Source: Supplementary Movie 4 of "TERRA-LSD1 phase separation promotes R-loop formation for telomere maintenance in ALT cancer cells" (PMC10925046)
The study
The authors examine the histone demethylase LSD1 and the telomeric RNA TERRA in human cancer cells that maintain telomeres without telomerase (the ALT pathway). A chemical dimerizer, TFH, links eDHFR-tagged LSD1 to Halo-tagged TRF1, a telomere protein, so that LSD1 can be brought to telomeres on demand in living cells.

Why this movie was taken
It is one of a set comparing parts of LSD1. Here U2OS cells express GFP-eDHFR-LSD1 lacking its N-terminal disordered region (ΔIDR, residues 171–852) and co-transfected Halo-TRF1. The supplementary list prints only "LSD1 IDR", apparently having lost the Δ; the main text assigns ΔIDR to this movie. Single panel: green is the GFP-tagged LSD1 fragment; TRF1 is not shown in a separate colour. TFH was added after the first time point; whether the printed 0 min is before or after addition is unsure. Spinning-disk microscopy, probably maximum projections; 49 frames, about 5 min apart, clock 0 to 245 min. Scale bar 5 µm.

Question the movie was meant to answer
After recruitment to telomeres, does the distribution of this LSD1 fragment change over time, and if so how?

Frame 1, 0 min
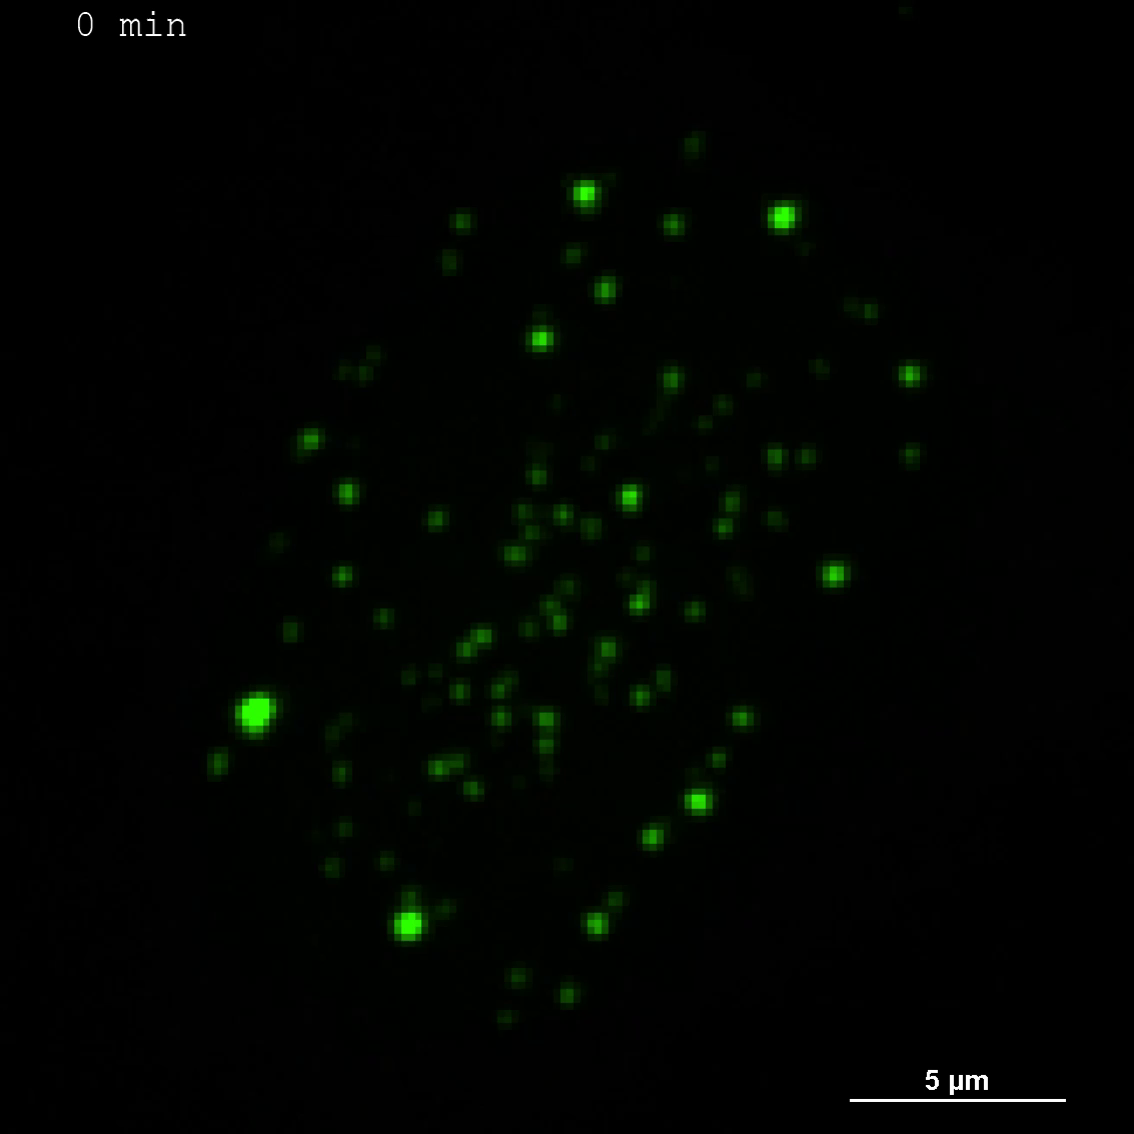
The system is the telomere set of a U2OS cell, a cancer line that maintains its chromosome ends without telomerase, by recombination-based copying between telomeres (ALT). TRF1 binds the double-stranded TTAGGG repeats, so Halo-TRF1 serves as an anchor. TFH bridges it to eDHFR, placing the GFP-tagged LSD1 fragment on chromosome ends. LSD1 normally demethylates histone H3, usually with partners such as CoREST. This fragment keeps the folded SWIRM, amine oxidase and tower domains but lacks the disordered N-terminal tail, so the experiment asks what the remainder does once concentrated at telomeres, including whether the foci stay separate or cluster.

The fragment already sits in roughly 80 to 100 discrete foci, scattered through an area about 16 by 20 µm that fits one nucleus, with almost no visible haze between them. That pattern suggests recruitment is well under way and that this frame follows TFH addition, although the display contrast could hide a dim unbound pool. Most foci are small and faint, while a few, notably one near the nuclear edge, are far brighter. ALT telomeres vary widely in length, so these probably carry more TRF1 or are already clustered telomeres; TRF1 is not shown separately, so telomere identity is inferred.

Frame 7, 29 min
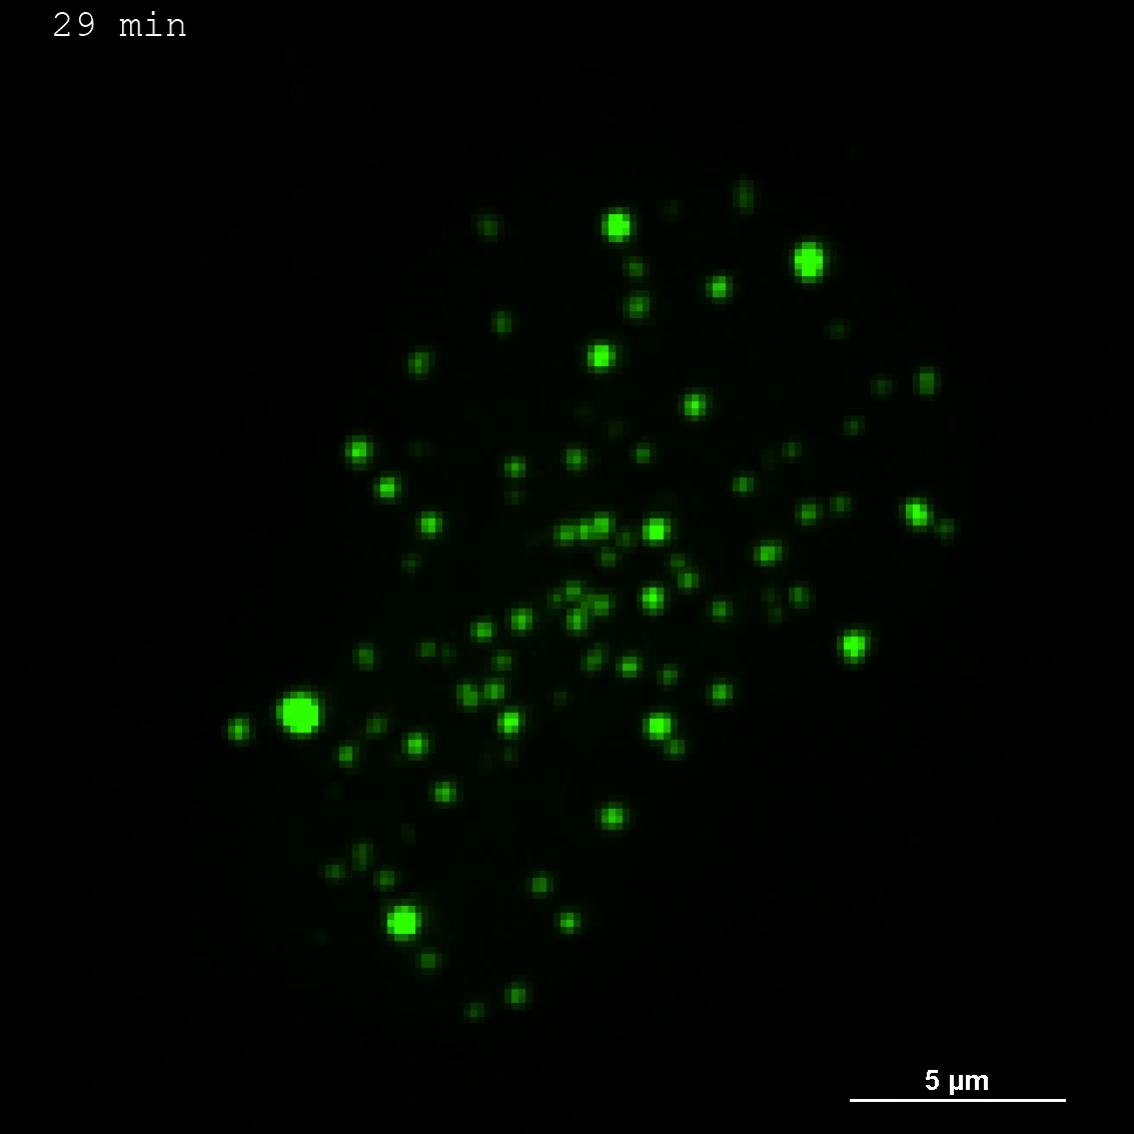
The LSD1 fragment goes on accumulating at telomeres, and a few neighbouring foci join. Foci brighten gradually across the nucleus and the largest, near the nuclear edge, looks bigger, so TFH-dependent loading probably had not finished at the first time point; a shift in focus could contribute.

In the lower half of the nucleus, two tight groups of dim foci each become one brighter spot within the first 5 to 10 minutes. These stay single to 29 min, so chance overlap in projection is less likely than real merging. The count falls only modestly, to about 75. The central foci crowd closer but most remain resolvable.

Much of the other movement is shared, as the nucleus turns and deforms, carrying its chromosomes along. Telomeres also jiggle locally, and if the fragment makes their surfaces adhesive, those already close would meet and hold. Ordinary ALT telomere clustering could explain the same few mergers, so a role for the fragment is not yet shown.

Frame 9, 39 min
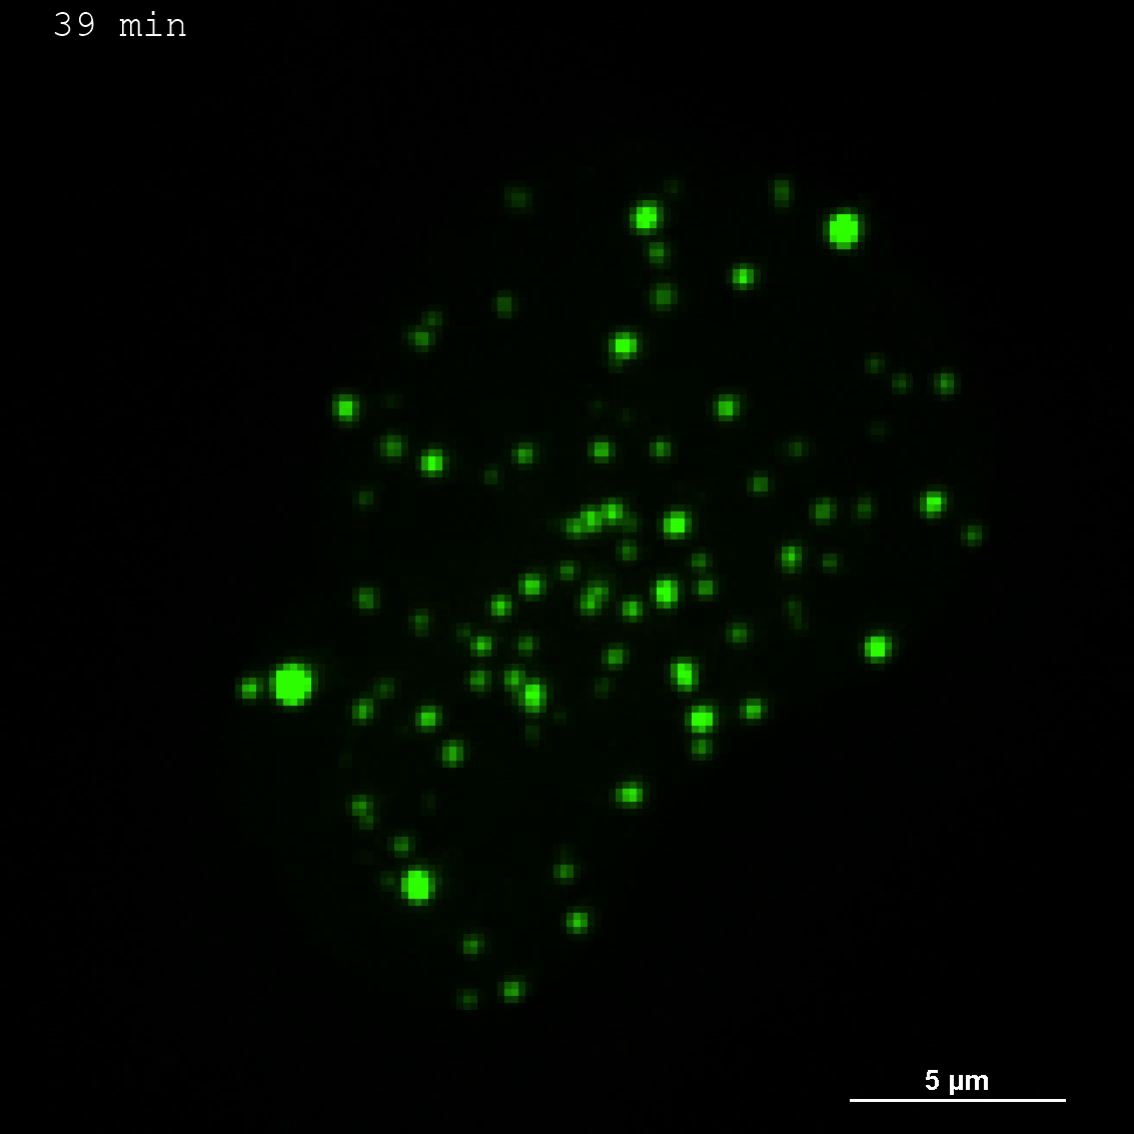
The telomeres keep jostling one another, but contact alone does not make them fuse. In the central crowd, one telomere drifts against a brighter neighbour by 34 min and stands apart again by 39 min. The short row above it blurs together and then resolves into three foci, though overlap in projection may explain this. Such separations argue against a strongly adhesive surface.

One probable merger occurs just below the crowd, where two foci about 1 µm apart at 29 min close in and become a single, brighter, slightly elongated spot. A small focus also approaches the largest one at the nuclear edge, narrowing the gap from about 1.4 to 1.0 µm, without joining.

The nucleus widens slightly along one axis and shortens along the other, so some shifts in spacing are probably chromatin carried by nuclear deformation. The count stays near 75, while individual foci brighten by roughly another 10%. The fragment is therefore still loading, more slowly than at first, and clustering remains sparse, perhaps no more than ordinary ALT encounters.

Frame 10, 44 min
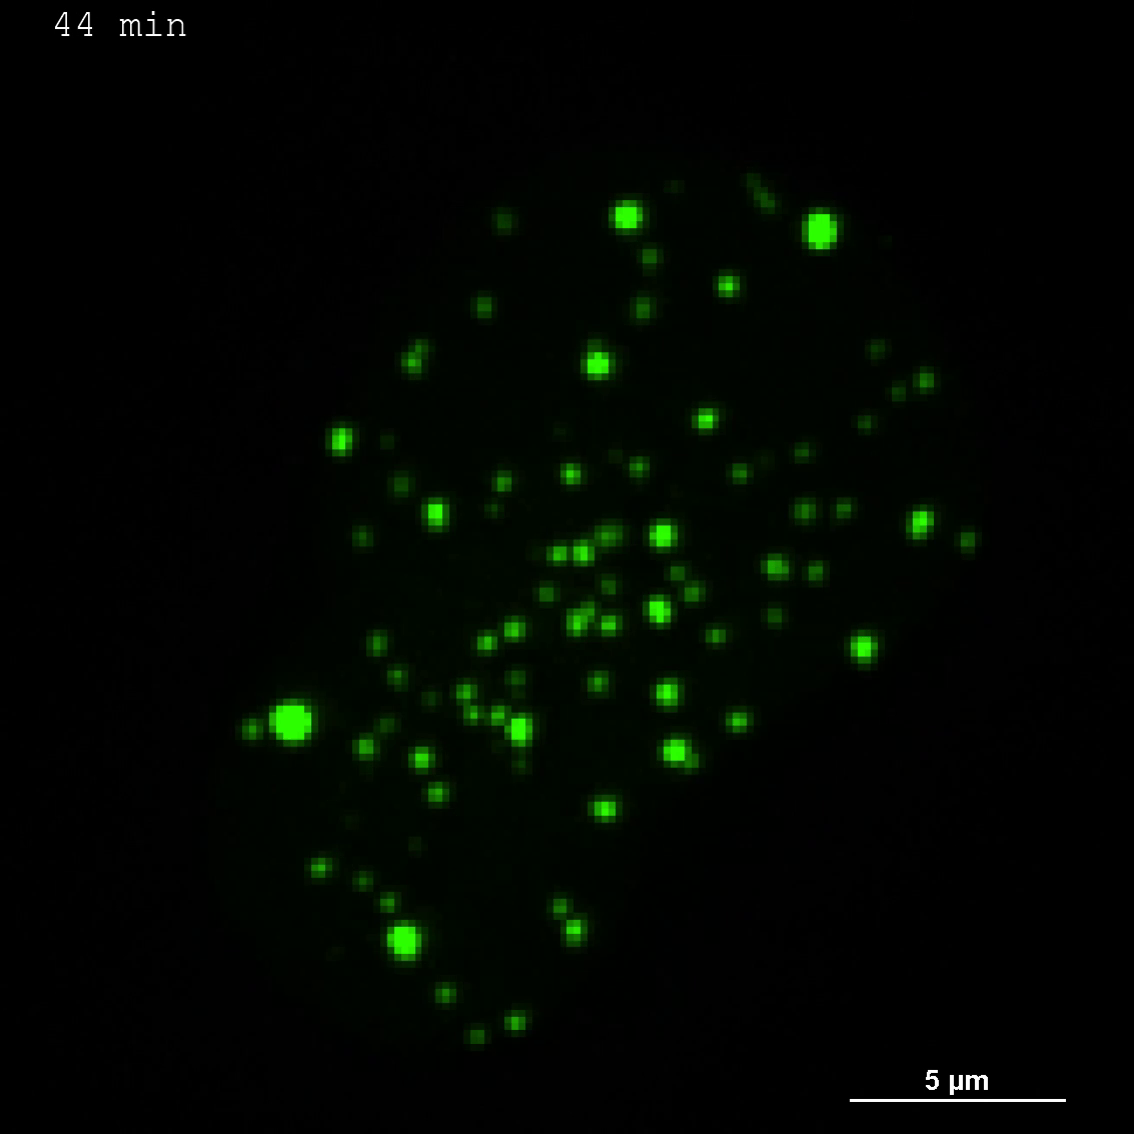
The telomeres are being carried along mainly by movement of the whole nucleus, while most keep their neighbours and identities. Foci on one side of the nucleus shift together by about 1 µm in five minutes, those on the opposite side shift less and in another direction, and the field lengthens slightly. This fits a nucleus turning and deforming with its chromatin.

Against that shared motion, contacts form and break in both directions. A close pair near the lower bright focus separates to about 1 µm, and the short central row spreads out, with its members still distinct. Meanwhile two foci near the lower end close from about 1.2 to 0.6 µm, and a dim one presses against a bright neighbour along the opposite edge. None of these approaches is yet a merger. The largest focus still keeps its small neighbour about 1 µm away.

Numbers are nearly unchanged and the foci brighten by several per cent, so the ΔIDR fragment is still loading, but it looks weakly cohesive at most, though pairs at different depths could mimic contact in projection.

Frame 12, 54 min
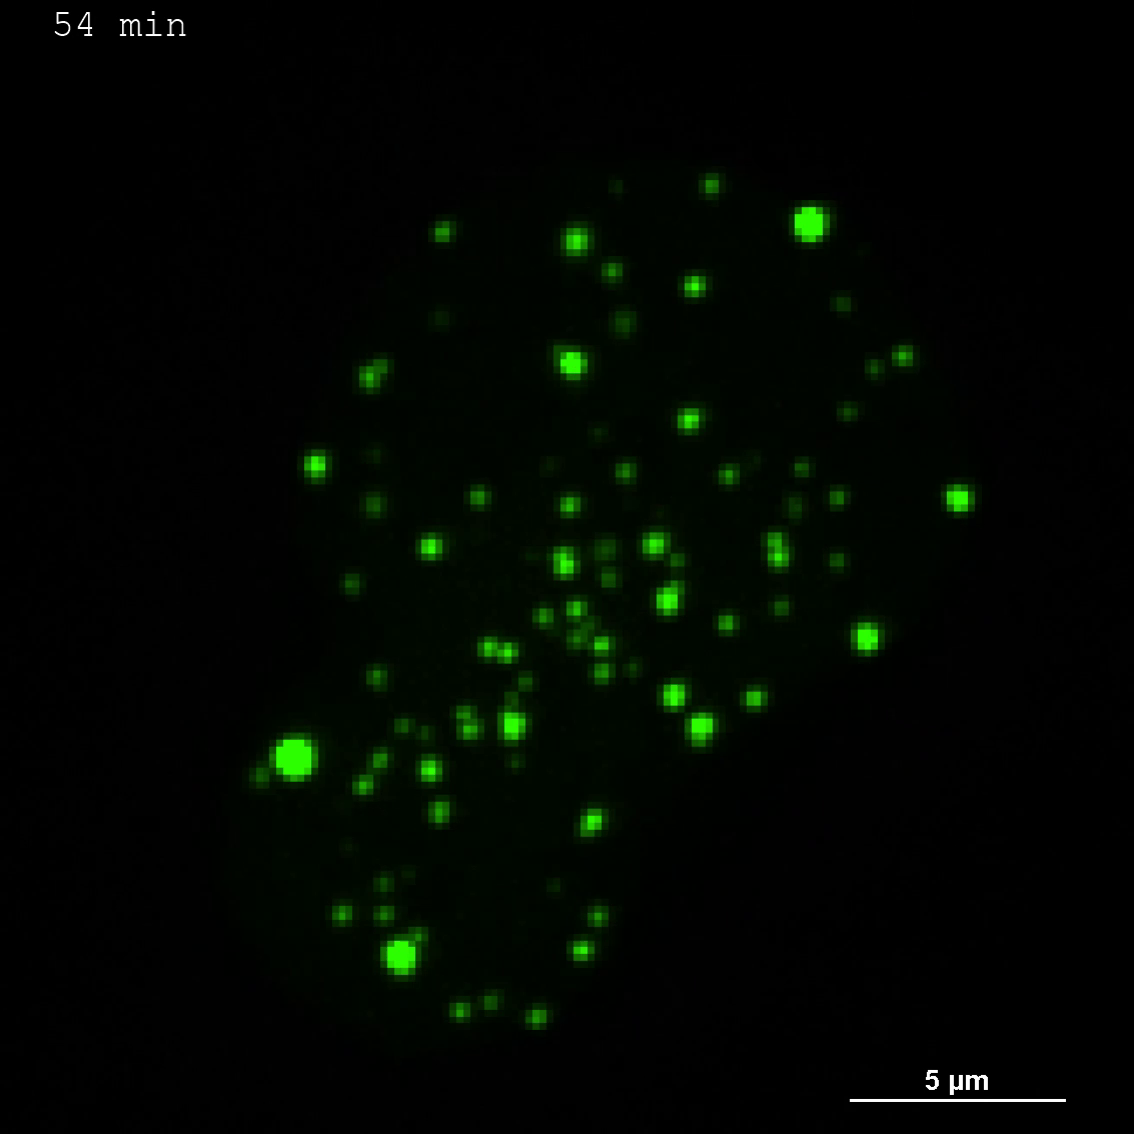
The telomeres now join more often than in the previous ten minutes. Several pairs pass through the same sequence, apart or just touching at 44 min, overlapping at 49 min and a single focus by 54 min. The clearest is at the nuclear edge opposite the largest focus, where a dim telomere about 1.1 µm from a bright one is absorbed. Others include the dim partner beside the lower bright focus and two neighbours in the central row.

Contact is still reversible, since the pair near the lower end overlaps and then reopens to about 0.9 µm, and the largest focus keeps its small neighbour. The fragment-coated telomeres therefore seem able to associate without LSD1's disordered tail, perhaps through its folded domains or ordinary ALT recombination contacts. Nuclear deformation continues to bring some ends together. "Weakly cohesive at most" may have been too strong, but these new joins have yet to prove lasting, and a pair stacked in depth could look single.

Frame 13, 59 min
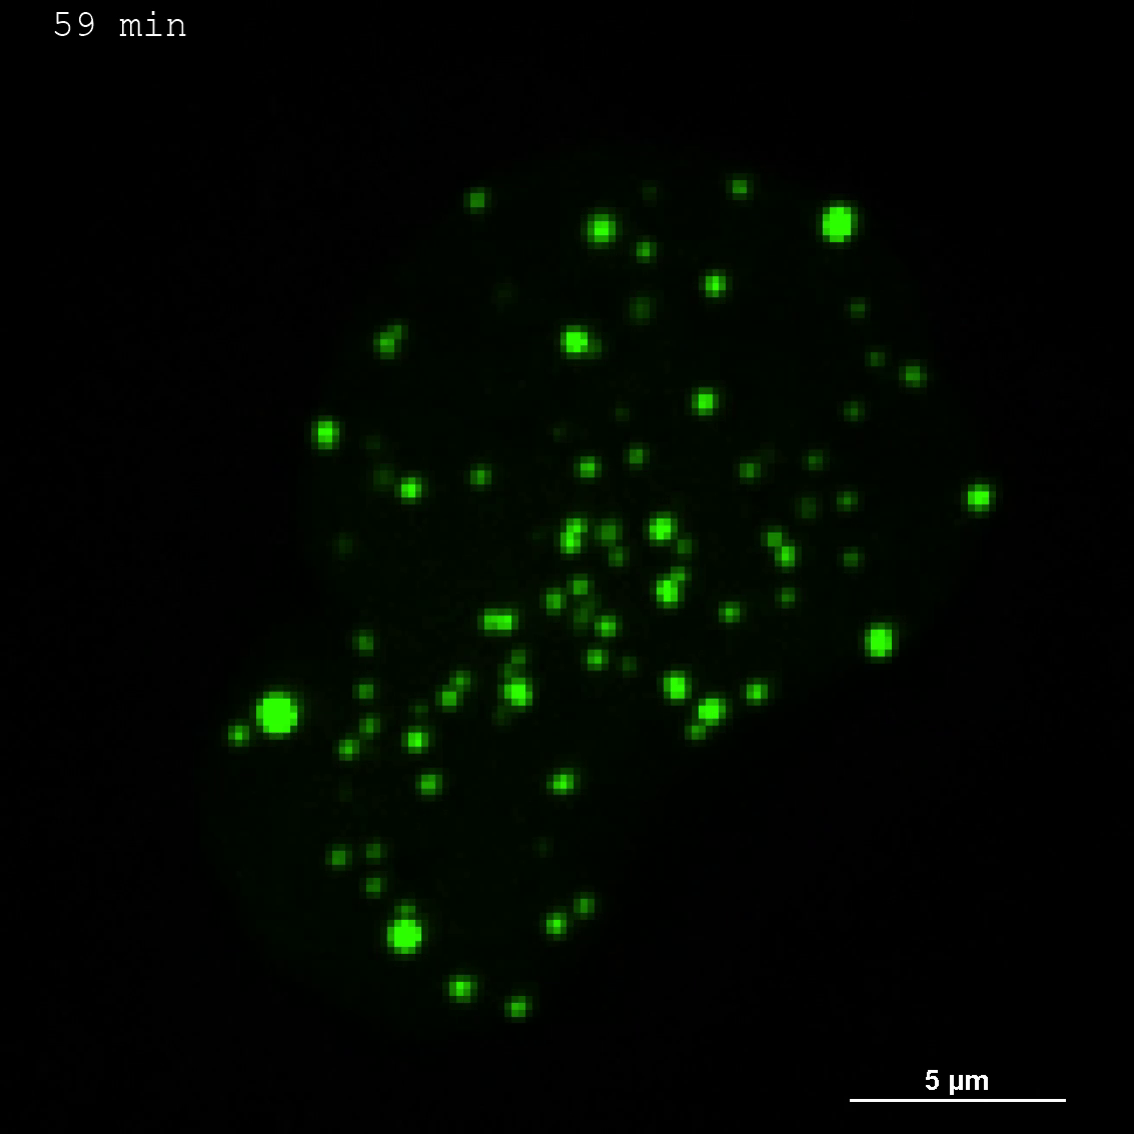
The joins reported at 54 min have mixed outcomes, so some were real association and others only contact or overlap in projection. The clearest one, at the nuclear edge opposite the largest focus, remains a single bright spot. Further along the same margin, another join comes undone: a dim telomere stands out again about 0.6 µm from its bright partner. A central bright focus also resolves into two touching spots. Other contacts deepen: a central pair draws into one short bar, and a dim telomere at the lower end disappears as its neighbour brightens, a probable join.

The nucleus keeps turning and deforming, but one telomere outruns this shared motion, moving about 1.4 µm and ending some 0.65 µm from a dim one that was 1.6 µm away. Long-range excursions are known for ALT telomeres undergoing recombination, though one step cannot separate that from local chromatin movement. The ΔIDR fragment so far accompanies mostly transient contacts, with an occasional join that holds.

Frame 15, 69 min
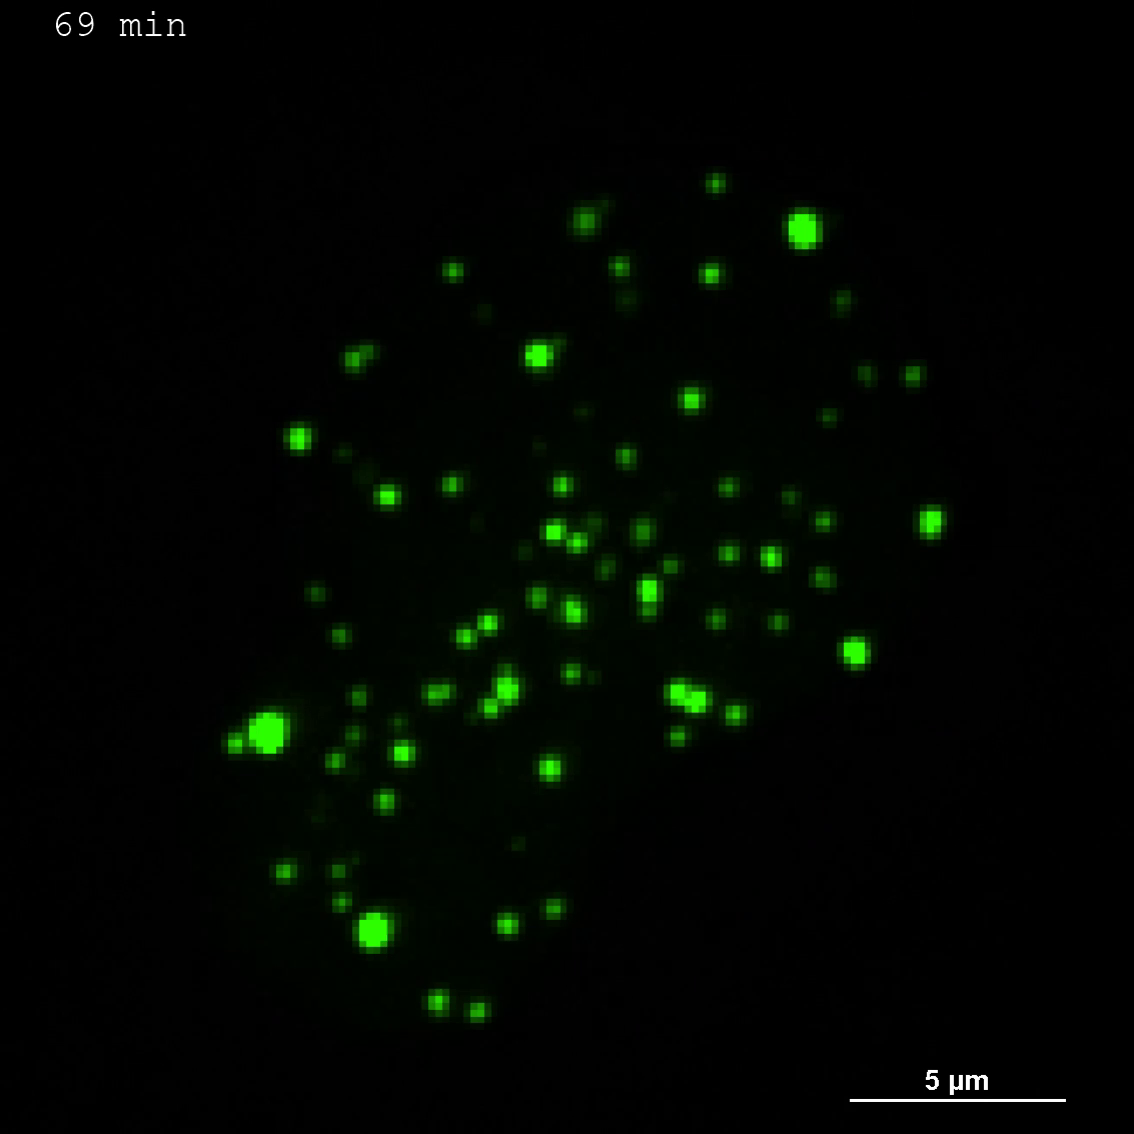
Telomeres keep trading partners, with contacts forming about as readily as they break. At the nuclear margin, two bright foci close from about 1.0 to 0.5 µm and stay touching from 64 min, while the dim telomere that had pressed against one of them comes free. Elsewhere, the central bar from 59 min reopens into two foci, and a touching pair separates to about 1 µm.

Some contacts persist: the dim partner at the lower bright focus disappears into it and has not reappeared, and a tight central group of four reduces to two foci, one brighter. The largest focus's companion moves closer, to 0.7–0.8 µm, but stays distinct.

Two bright foci dim without an obvious split, probably because they moved in depth as the nucleus turned and narrowed slightly. About 70 foci remain, suggesting at most slow coarsening. Folded LSD1 domains may contribute to the lasting joins, but ordinary ALT encounters would also explain them.

